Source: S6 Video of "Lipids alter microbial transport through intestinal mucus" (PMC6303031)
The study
The authors track swimming E. coli in buffer or in mucus scraped from pig small intestine, with or without a model "fed state" medium (bile salt, lecithin, soybean oil, oleate and monoglyceride, forming an oil-droplet emulsion).

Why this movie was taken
To see bacteria and lipid droplets together in mucus. GFP-expressing E. coli MG1655 were incubated for 30 min in fed state medium, which was then dosed to mucus. Lipid was stained with BODIPY and is shown in white/grey. The bacterial and lipid channels were filmed one after the other and overlaid, so they are not simultaneous. The coloured diamonds and lines appear to be the tracked bacteria and their trajectories; a meaning for individual colours is not given. Single panel, widefield fluorescence, 220 x 206 pixels. The caption says 20 s and 40x (a related figure legend says 20x); the file has 186 frames, fewer than 20 s at the stated 30 frames per second, so the frame interval is unsure. No clock or scale bar.

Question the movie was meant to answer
How do bacteria move in lipid-dosed mucus, and how do their paths relate to the lipid droplets?

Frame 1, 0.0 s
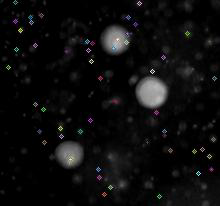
Small-intestinal mucus is a hydrated mesh of mucin glycoproteins that slows particles and microbes on their way to the epithelium. Here it also holds a meal-like emulsion: bile salt and lecithin coat the oil, keep it dispersed as droplets, and form mixed micelles too small to see here. *E. coli* MG1655 normally swims by rotating a bundle of flagella, running roughly straight and reorienting when motors reverse and the bundle loosens. Electron microscopy of pig intestinal mucus found pores of 10-700 nm, mostly narrower than a cell (PMC6030187), so a swimmer must use wider gaps or push the mesh aside; otherwise it jiggles in place or sticks to mucin. Fed-state medium could change this by altering the mesh, the cells' surface or motility, or by putting oil in their way.

At the start, BODIPY marks three large round droplets of similar size, rounded by interfacial tension, with a few faint small bodies and a haze near the lower edge. Nearly all the other small grey spots and discs are bacteria at different depths: in the companion recording of this same field, where the two signals can be separated (S5 Video), they carry GFP rather than BODIPY. Some forty of these cells are tracked, scattered between the droplets with no obvious coat around them, though several overlie the uppermost one. Because the channels were filmed separately and depth is collapsed, overlap does not show attachment. The markers have almost no trails yet, so swimming and trapped cells cannot be told apart.

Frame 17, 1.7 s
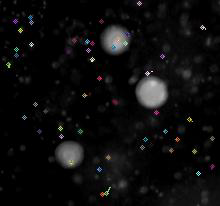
Most of the bacteria that stay tracked are held nearly in place, as expected if the mucin mesh confines or binds them, although non-motile cells would look similar. Their markers barely shift, including several over or beside the large droplets and many in mucus away from large oil, so a large droplet is not needed to stop a cell.

A few cells do travel: one near the lower edge draws a short, fairly steady path, and another shifts slightly sideways just outside the middle droplet's upper rim. A third has no marker but shows as a bright patch over that droplet; its GFP spot crosses the upper part of the oil in projection, heading for the cell outside the rim. Most neighbours do not move with these cells, which argues against bulk flow. Slow swimming through local gaps is the likeliest cause, but the overlap with oil does not establish contact.

Other markers appear and vanish within a few frames. Some may be faster swimmers crossing the focal plane or outrunning the tracker, so the persistent tracks probably over-represent slow cells.

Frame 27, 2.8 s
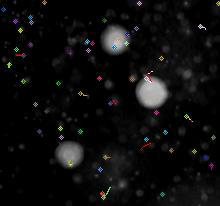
The tracked movers happen to creep the same way: at least four scattered cells, from the middle of the field to the far side of the large droplets, advance in small steps, each covering only a fraction of a large droplet's diameter. This could suggest a shared drift, but when all GFP bodies are counted, including those out of focus, the moving cells head in widely different directions with at most a weak common bias. Slow, independent swimming is therefore likelier than drift.

The track beside the middle droplet jumps onto its rim in one step, but no cell leapt there. The tracker switches from the cell just outside the rim to the one that had been crossing the oil, which arrives at that moment and carries straight on past the rim at about a quarter of the droplet's diameter per second. The first cell remains behind, now unmarked. Two other paths, one below that droplet and one on the opposite side of the field, also appear abruptly and barely grow; these could be brief runs or more tracker switches. The overlap with oil still does not establish contact.

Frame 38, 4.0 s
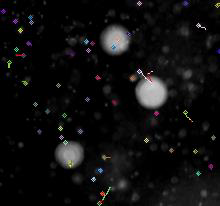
The bacterium at the middle droplet was not firmly held by the oil: it moves off the rim into the surrounding mucus at about the pace it had over the droplet. The overlap was therefore brief contact or only projection.

The slow movers now differ in heading. The cell beyond that droplet turns toward the top of the field, the one near the lower edge continues the other way, and a cell on the far side shifts opposite to the earlier creep. One uniform drift explains this poorly, and neighbouring moving cells show no common direction, so slow swimming through gaps in the mesh is the better explanation.

Most other cells remain confined. At two spots a marker disappears but a small body remains, and at one a new marker later returns. These bodies carry GFP, so they are bacteria whose tracks were lost and restarted, probably because they lie slightly out of focus. That weakens my idea that vanishing markers are fast swimmers.

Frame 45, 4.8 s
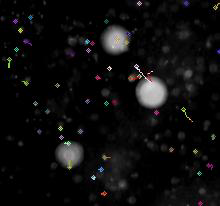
Most tracked bacteria remain confined, while a few creep through gaps in mucus that otherwise holds firm. The cell that left the middle droplet keeps going in small steps on nearly the same heading, with no return to the oil, so continued binding to that droplet is unlikely. A cell on the opposite side of the droplet moves roughly parallel to it, and one far across the field shifts similarly, but another near the top corner heads partly downward. A few similar headings are expected by chance among independent swimmers, so they do not require a local current.

Beside the middle droplet, a track jumps once from a small out-of-focus body toward the rim. Both places hold GFP-expressing cells: the body is a blurred bacterium, and the new position is a sharper cell that becomes distinct as the departing swimmer moves away. The tracker has switched between them, so no cell hopped. On the uppermost droplet, markers swap position abruptly because several GFP spots lie close together over the oil, so individual tracks there are less trustworthy. The lower-edge track ends at the field boundary, so its loss is not arrest.

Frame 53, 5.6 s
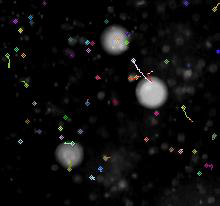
The mucus still confines most bacteria, and the few moving cells look less and less like particles in a shared flow. At the side of the field away from the middle droplet, one cell climbs toward the top while a near neighbour edges downward, and a cell in the lower far corner moves sideways. Independent slow swimming through gaps in the mesh fits this best.

The cell that left the middle droplet keeps advancing in small steps, its path bending slightly, while the cell on that droplet's opposite side has nearly stalled. Beside the middle droplet, the sharper cell creeps away from the rim toward the blurred bacterium next to it, so it is moving rather than trapped at the oil.

On the lowest droplet, a marker slides tangentially along the upper rim at about a tenth of the droplet's diameter per second. Its GFP spot came in from the mucus outside at this same pace, so the oil has not captured or slowed it; it could be moving along the interface or passing above or below. On the uppermost droplet, a rim marker vanishes and another later appears in the same place, supporting restarted tracks.

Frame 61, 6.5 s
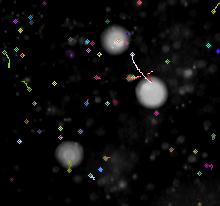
Bacteria remain confined across most of the mucus, while local gaps still let a few creep along persistent paths. The cell that left the middle droplet advances in small steps, and its path bends until it passes beside the uppermost droplet without visibly touching it. At the far side of the field, the climbing cell veers outward while its neighbour keeps descending, so their opposition has now lasted.

A blurred body between the droplets also travels a comparable distance in another direction. It carries GFP, not BODIPY, so it is a bacterium out of focus rather than drifting oil. It has kept roughly one course since early in the movie, and persistence like this in several directions at once suits independent swimming.

The cell sliding along the lowest droplet loses its marker, but its GFP spot continues at the same pace toward the end of the upper rim, so the loss is not capture. The nearly stalled cell beyond the middle droplet also loses its marker while its spot stays. Markers over the uppermost droplet again vanish and reappear; the GFP cluster there persists, but continuous residence of any one cell is unproven.

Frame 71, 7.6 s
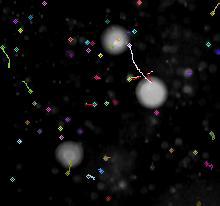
The cell that left the middle droplet reaches another oil surface: it creeps steadily along its bent path until its marker overlaps the rim of the uppermost droplet. My last note had it simply passing by; contact or passage at a different depth is now possible, but binding would require it to stop there. A track over the lowest droplet instead moves outward past the rim, so that cell is not firmly held by the oil.

Near the middle of the field, a track jumps sideways onto a blurred body that had been moving gradually downward. Both are GFP-expressing bacteria: the tracker switches from a cell that has nearly faded from focus to the out-of-focus swimmer passing beside it. Of two brighter bodies that gain markers, one, beyond the middle droplet, is another blurred bacterium. The other, near the lower edge, is marked only briefly and does carry BODIPY with a faint GFP signal, so here a cell at the oil and tracked lipid cannot be separated.

Most other cells remain confined, while the climbing and descending cells at the far side keep their opposed headings.

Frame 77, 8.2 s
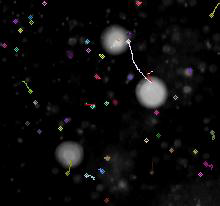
The cell that reached the uppermost droplet is not held there: it keeps taking small steps along the rim, slightly inward in projection. Sliding along the interface or passing above or below it would look the same, but firm binding is unlikely. At the lowest droplet, the cell that moved outward pauses just beyond the rim, so mucus can hold it up without visible oil contact.

At the far side, the descending cell has also stalled, while the climbing cell's track ends at the field boundary, so that loss is not arrest. Below the middle droplet, a faint track lengthens steadily downward among stationary neighbours, and the cell near the top corner still descends. Movement stopping at one site and persisting elsewhere fits swimmers meeting an uneven mesh.

Beside the middle droplet, a marker vanishes, but its cell has not escaped or stuck: a GFP spot emerges on the other side of the blurred bacterium it had been crossing. One cell moves past another that stays in place.

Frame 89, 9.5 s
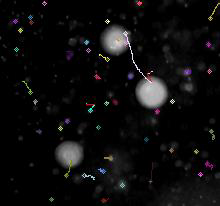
The cell at the uppermost droplet keeps moving instead of settling. In small, fairly regular steps it climbs further along the rim, and its projected path stays close to the droplet's curve. That makes sliding along the surfactant-coated interface somewhat more plausible, but a cell crossing above or below the oil could still trace this path.

Just below the same droplet, a cell that had been confined now creeps steadily away in nearly the opposite direction. Two neighbours separating like this is hard to explain by uniform flow; swimming through separate gaps in the mesh fits better. The descending cells near the top corner and below the middle droplet also continue, while most others stay held by mucus.

Near the centre of the field, the track that jumped onto the moving body continues downward. The body is an out-of-focus bacterium on a steady course, so the track now follows a real swimmer. Lower down, a long-visible lipid body also gains a marker. It carries BODIPY with only a weak GFP signal, so this marker could be a cell at the oil or lipid mistaken for one.

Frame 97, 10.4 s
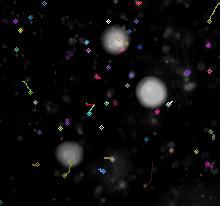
The bacterium at the uppermost droplet still isn't held by the oil. It keeps its slow, stepwise climb, but its path stays nearly straight and reaches the outer edge of the rim instead of bending round with it. I therefore retract some of my support for sliding along the interface; crossing above or below the droplet fits at least as well. Its track then ends abruptly while a faint body remains in place, so tracker loss is likelier than sudden escape.

Beside the middle droplet, a cell that has been creeping steadily for some time draws close to the rim. One approach cannot show attraction.

Below that droplet, the descending cell turns sideways, as a swimmer following bends in the mesh would, while the stalled cell at the far side remains arrested. The cell that paused beyond the lowest droplet has inched a little further out.

Near the bottom, the lipid body loses its marker without disappearing, so detection rather than the body changed. Most other bacteria remain confined by the mucus.

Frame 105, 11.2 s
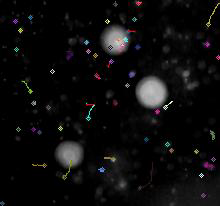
The bacterium beside the middle droplet now appears to be passing the oil rather than heading into it. It keeps its straight course in small steps, but its distance from the rim has stopped shrinking, so last note's approach looks like a chance near-pass. The droplet neither captures it nor bends its path.

On the outer side of the lowest droplet, another cell creeps steadily toward the oil, while the cell that turned sideways below the middle droplet travels the opposite way. Cells moving against each other through firm surroundings fit independent slow swimming and exclude one shared drift. The cell that left the lowest droplet has crept slightly further into the mucus and is now nearly still.

Below the uppermost droplet, a previously still marker jumps once toward the oil, then stops. A hop between gaps is possible, but so is a tracker switch: at that droplet's rim another marker jumps out and back between two GFP cells lying side by side. Beyond the middle droplet, a bright body again loses its marker but persists; it is an out-of-focus bacterium that the tracker detects only intermittently.

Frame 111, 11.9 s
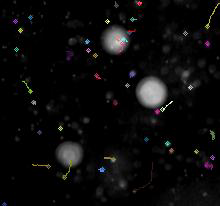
The bacterium beside the middle droplet slips past the oil on its original heading. Its steps are small, its distance from the rim stays about constant, and it is now close to a cell that stays put near the rim. One cell advancing beside an immobile one suggests that trapping depends on local mucin structure or attachment, not on nearness to oil alone.

The cell outside the lowest droplet keeps creeping toward the oil without reaching it, while the one that turned sideways below the middle droplet continues the opposite way. Their steady, opposed courses fit slow swimming better than flow. The cell descending near the top corner barely advances.

Near the centre, the downward track ends, yet the out-of-focus bacterium it followed is still there, just farther along the same heading. The cell has not stopped or escaped; only its marker is lost. The marker that jumped below the uppermost droplet also vanishes, leaving no clear body, so its supposed hop remains unproven.

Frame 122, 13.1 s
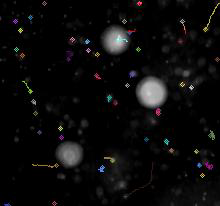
A creeping bacterium meets the immobile one beside the middle droplet and is not stopped by it. Their GFP spots overlap and the mover's track vanishes, but two spots soon separate again, one in place and one emerging beyond it. The cell therefore slips past its neighbour, probably at a slightly different depth.

Outside the lowest droplet, the approaching cell advances almost to the rim without yet stopping, so capture is untested. The cell beyond that rim loses its track while its faint body remains nearby, again pointing to lost detection.

Near the top corner, a newly tracked cell climbs in regular steps while its neighbour creeps downward. These opposed paths through firm mucus favour slow swimming through separate gaps.

Over the uppermost droplet, one track edges inward; movement along the interface or at another depth would look alike. Near the centre, a marker lands on a body already visible there, a blurred bacterium rather than lipid.

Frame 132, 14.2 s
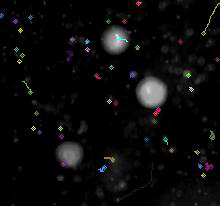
The bacterium approaching the lowest droplet probably carries on past its rim instead of being stopped there. Its track is lost at the edge, and shortly afterwards a marker appears just inside the droplet's outline, on the same heading and about where the old pace, roughly a quarter of the droplet's diameter per second, would have put it. It then inches inward. Swimming above or below the oil explains this simply, though movement along the surface cannot be excluded.

Near the top corner, the climbing cell keeps rising until its track is lost, while its neighbour still descends, as independent swimmers would. Below the middle droplet, the cell that slipped past its immobile neighbour moves on beyond it.

The cell that turned sideways below the middle droplet continues diagonally toward the bottom. The faint body at the tip of its trail is its own GFP signal, with no sign of associated lipid.

Over the uppermost droplet, the inward track loses its marker while a bright spot persists; the spot is a GFP cell overlying the oil. Mucus still confines most other bacteria.

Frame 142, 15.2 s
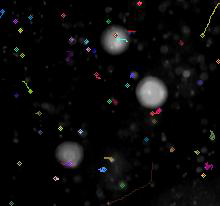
The bacterium over the lowest droplet keeps advancing in small steps, cutting inward on a nearly straight chord at about the pace it had in open mucus. A straight, unslowed path that does not follow the rim favours a cell passing above or below, though crawling over the curved surface could project similarly. Another, blurred bacterium already overlies the same part of the droplet, so their signals run together for a while.

Just outside that droplet, the cell that had earlier left it and nearly stopped creeps outward again and regains a marker. It covers less ground than the crossing cell and in the opposite direction, so one local current does not explain both. The diagonal swimmer also continues toward the bottom.

Over the uppermost droplet, the lost marker's GFP spot is tracked again but barely moves. This could be a cell arrested at the oil or one held in mucus above or below it.

Below the middle droplet, one of two close cells creeps sideways while its partner stays, consistent with confinement that differs from place to place. Most other cells remain held.

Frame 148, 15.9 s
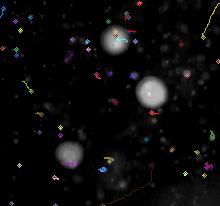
The bacterium over the lowest droplet is probably crossing above or below the oil. It continues in small, even steps along a nearly straight line, and has now passed its closest approach to the droplet's centre and is close to the opposite rim. The oil neither holds it nor bends its path, though crawling over the curved surface isn't strictly excluded.

Elsewhere, slow movement continues in firm mucus. A cell at the far side climbs while the one near the top corner barely descends, and the diagonal swimmer reaches the lower field boundary. Below the middle droplet, the sideways-creeping cell has nearly stalled; its partner loses its marker, but the GFP spot stays where it was, so that cell is still held.

Tracking of blurred cells stays intermittent. Several markers disappear while small GFP bodies persist, and one lands on a bright out-of-focus bacterium that was already visible beyond the middle droplet. The new marker over the uppermost droplet likewise falls on GFP signal already present there, so it doesn't show that a bacterium arrived.

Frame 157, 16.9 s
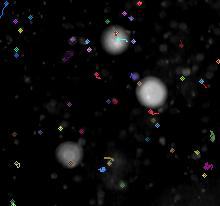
The bacterium crossing the lowest droplet leaves it on the far side. Its marker is lost near the exit rim, but its GFP spot carries on along the same straight line into the mucus with no clear change of pace, so the oil neither held nor deflected it. A marker that soon appears back along the chord and barely moves belongs to the other, blurred bacterium that overlies the droplet. Passage above or below the oil is now the simplest reading, since steady crawling across a curved surface should look slower near the rims.

Mucus still confines most bacteria. At the far side, one cell keeps climbing in small steps, while a cell near the lower edge wanders through a tiny loop, as expected of motion inside a tight pocket. The track descending near the top corner vanishes inside the field, leaving that cell's fate open.

Beyond the middle droplet, a marker rests, then jumps once onto a faint bacterium already visible there, probably a tracker switch rather than a hop. On the middle droplet's rim a GFP spot sharpens into view and gains a marker without an approach path, so it does not demonstrate capture by oil.

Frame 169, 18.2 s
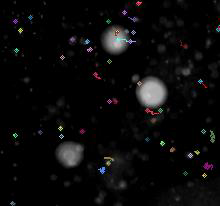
The large droplets keep their positions and outlines while bacteria move over and around them. A small body that bordered the lowest droplet creeps inward until it overlaps the rim; it carries GFP and no BODIPY, so it is an out-of-focus bacterium passing into the droplet's projection, not oil about to coalesce. The bacterium that crossed this droplet continues away through the mucus, while the blurred one still overlying it loses its marker but not its spot, so one cell passes where another stays.

Bacteria near oil still behave differently elsewhere. One creeps in small steps along the middle droplet's lower edge, while a cell on its other side stays fixed. Near the uppermost droplet, one cell edges toward the rim as another moves past in roughly the opposite direction, which argues against one shared current or a general pull toward oil.

The climbing cell at the far side reaches the field boundary, so its loss isn't arrest. Beside the middle droplet, the blurred bacterium loses its marker but remains.

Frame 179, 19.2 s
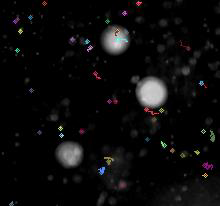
The bacterium edging toward the uppermost droplet reaches its rim in small, even steps and loses its marker there, but its GFP spot is still at the rim. It has met the oil's outline in projection; whether it has stopped or is crossing at another depth is not yet clear. The cell that was moving past also loses its marker.

Below the middle droplet, the creeping cell takes one more small step and then holds still. A mucin strand, a tight gap or the oil surface could each be stopping it. The marker on that droplet's upper rim disappears as the GFP spot under it dims, so this was probably a bacterium that stayed put and then left focus.

At the far side, one cell inches back along its own path while another keeps moving outward and downward. Backtracking suits a cell exploring a pocket, though diffusion could do it.

The blurred bacterium overlapping the lowest droplet moves further inward, approaching the one already there. The BODIPY outline does not change, so nothing here shows droplets fusing.

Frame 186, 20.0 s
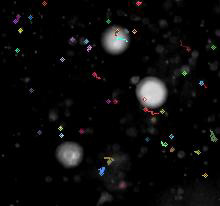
Mucus still holds most of the bacteria, and the few movers only inch along. The cell below the middle droplet stays arrested while its neighbour slips slightly away from the oil, so nearness to oil does not set one common behaviour. At the far side, one cell keeps creeping outward and downward, fitting slow swimming through the mesh.

The new markers don't show cells arriving at oil. One appears over the middle droplet without an approach path, where a faint GFP spot already lay, and another lands on the blurred bacterium beyond it. Lower down, a marker vanishes and uncovers a round body that carries GFP and no BODIPY: a bacterium out of focus, still in place after its track is lost.

Over the lowest droplet, the inward-moving bacterium now lies close to the one already there, and the two are hard to tell apart. The droplet's outline is unchanged, and the event is cells overlapping in projection rather than coalescence of oil.

Over the whole movie, confinement by mucin explains the held cells better than capture by large droplets, while the minority that travel do so independently of one another, as swimmers would.

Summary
Small-intestinal mucus, a mesh of mucin glycoproteins, holds both *E. coli* and a surfactant-stabilised oil emulsion, and it keeps most tracked bacteria confined. BODIPY marks three large droplets and a few small bodies near the lower edge; nearly all other small grey bodies are GFP bacteria, many out of focus (S5 Video shows this field with the signals separable). Several cells keep almost the same spots from 0 to 20 s, many far from large oil. A minority travel. One crosses the upper part of the middle droplet from the start, clears its rim by about 4 s, reaches the uppermost droplet near 7.6 s and is tracked to 10.4 s. Another follows a straight course through mucus, enters the lowest droplet's outline near 14 s and leaves the far side at about 16.5 s with no clear change of pace. A third passes the middle droplet between 10.4 and 11.9 s, then slips past an immobile cell near 13 s. Moving neighbours share no common direction, which favours independent swimming over local flow. From about 16 to 20 s an out-of-focus bacterium moves over the lowest droplet; no droplets are seen to fuse. Times are nominal because the frame interval is unsure.

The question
Bacteria in lipid-dosed mucus are mostly confined, with a few persistent, nearly straight paths. The paper's films of *E. coli* in buffer give a scale: over 2 s the typical tracked cell here moves about one-seventh as far as cells exposed to fed-state medium in buffer (S2 Video), if both are at 40x, and still far less if this one is at 20x. In another study with this strain, pig mucus lowered median speed from 11.8 to 5.3 µm/s without added lipid (PMC6030187). Large droplets neither visibly attract nor reliably hold cells: they leave a rim (4.0 s), pass by (11.2-11.9 s), cross in projection (14-16.5 s), or stop in mucus. Contact with oil is not established, because depth is collapsed and the channels are not simultaneous. None of the films shows mucus without lipid, so whether lipid changes motility there remains open. Markers often drop off blurred cells that are still present, and one lower lipid body sometimes gains a marker. Fast cells may have been missed.

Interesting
1. Confinement seems to come in two forms. Some cells stay fixed for 20 s, while others, especially toward the lower far side, trace small tangled loops. This could separate adhesion to mucin from caging in pockets. Moderately sure of the pattern, less of the cause; compare non-motile, fimbria-deficient and adhesin-blocked strains.

2. The cells that do travel are not especially slow. The best movers cover about a quarter of a droplet diameter per second in nearly straight lines, similar to a typical tracked cell in the buffer films if the magnifications match. Mucus may mainly divide cells into held and moving groups, with the movers using wide gaps. Moderately sure; track dead cells and inert beads beside live cells in three dimensions.

3. A cluster of bacteria overlies the uppermost droplet throughout, about twice the number expected from the average density, while the middle droplet has fewer than expected. Together the three droplets show no clear enrichment, so one droplet may have caught cells or simply lies under a crowded patch. Low confidence; confocal stacks with simultaneous channels would show whether the cells sit at the interface.

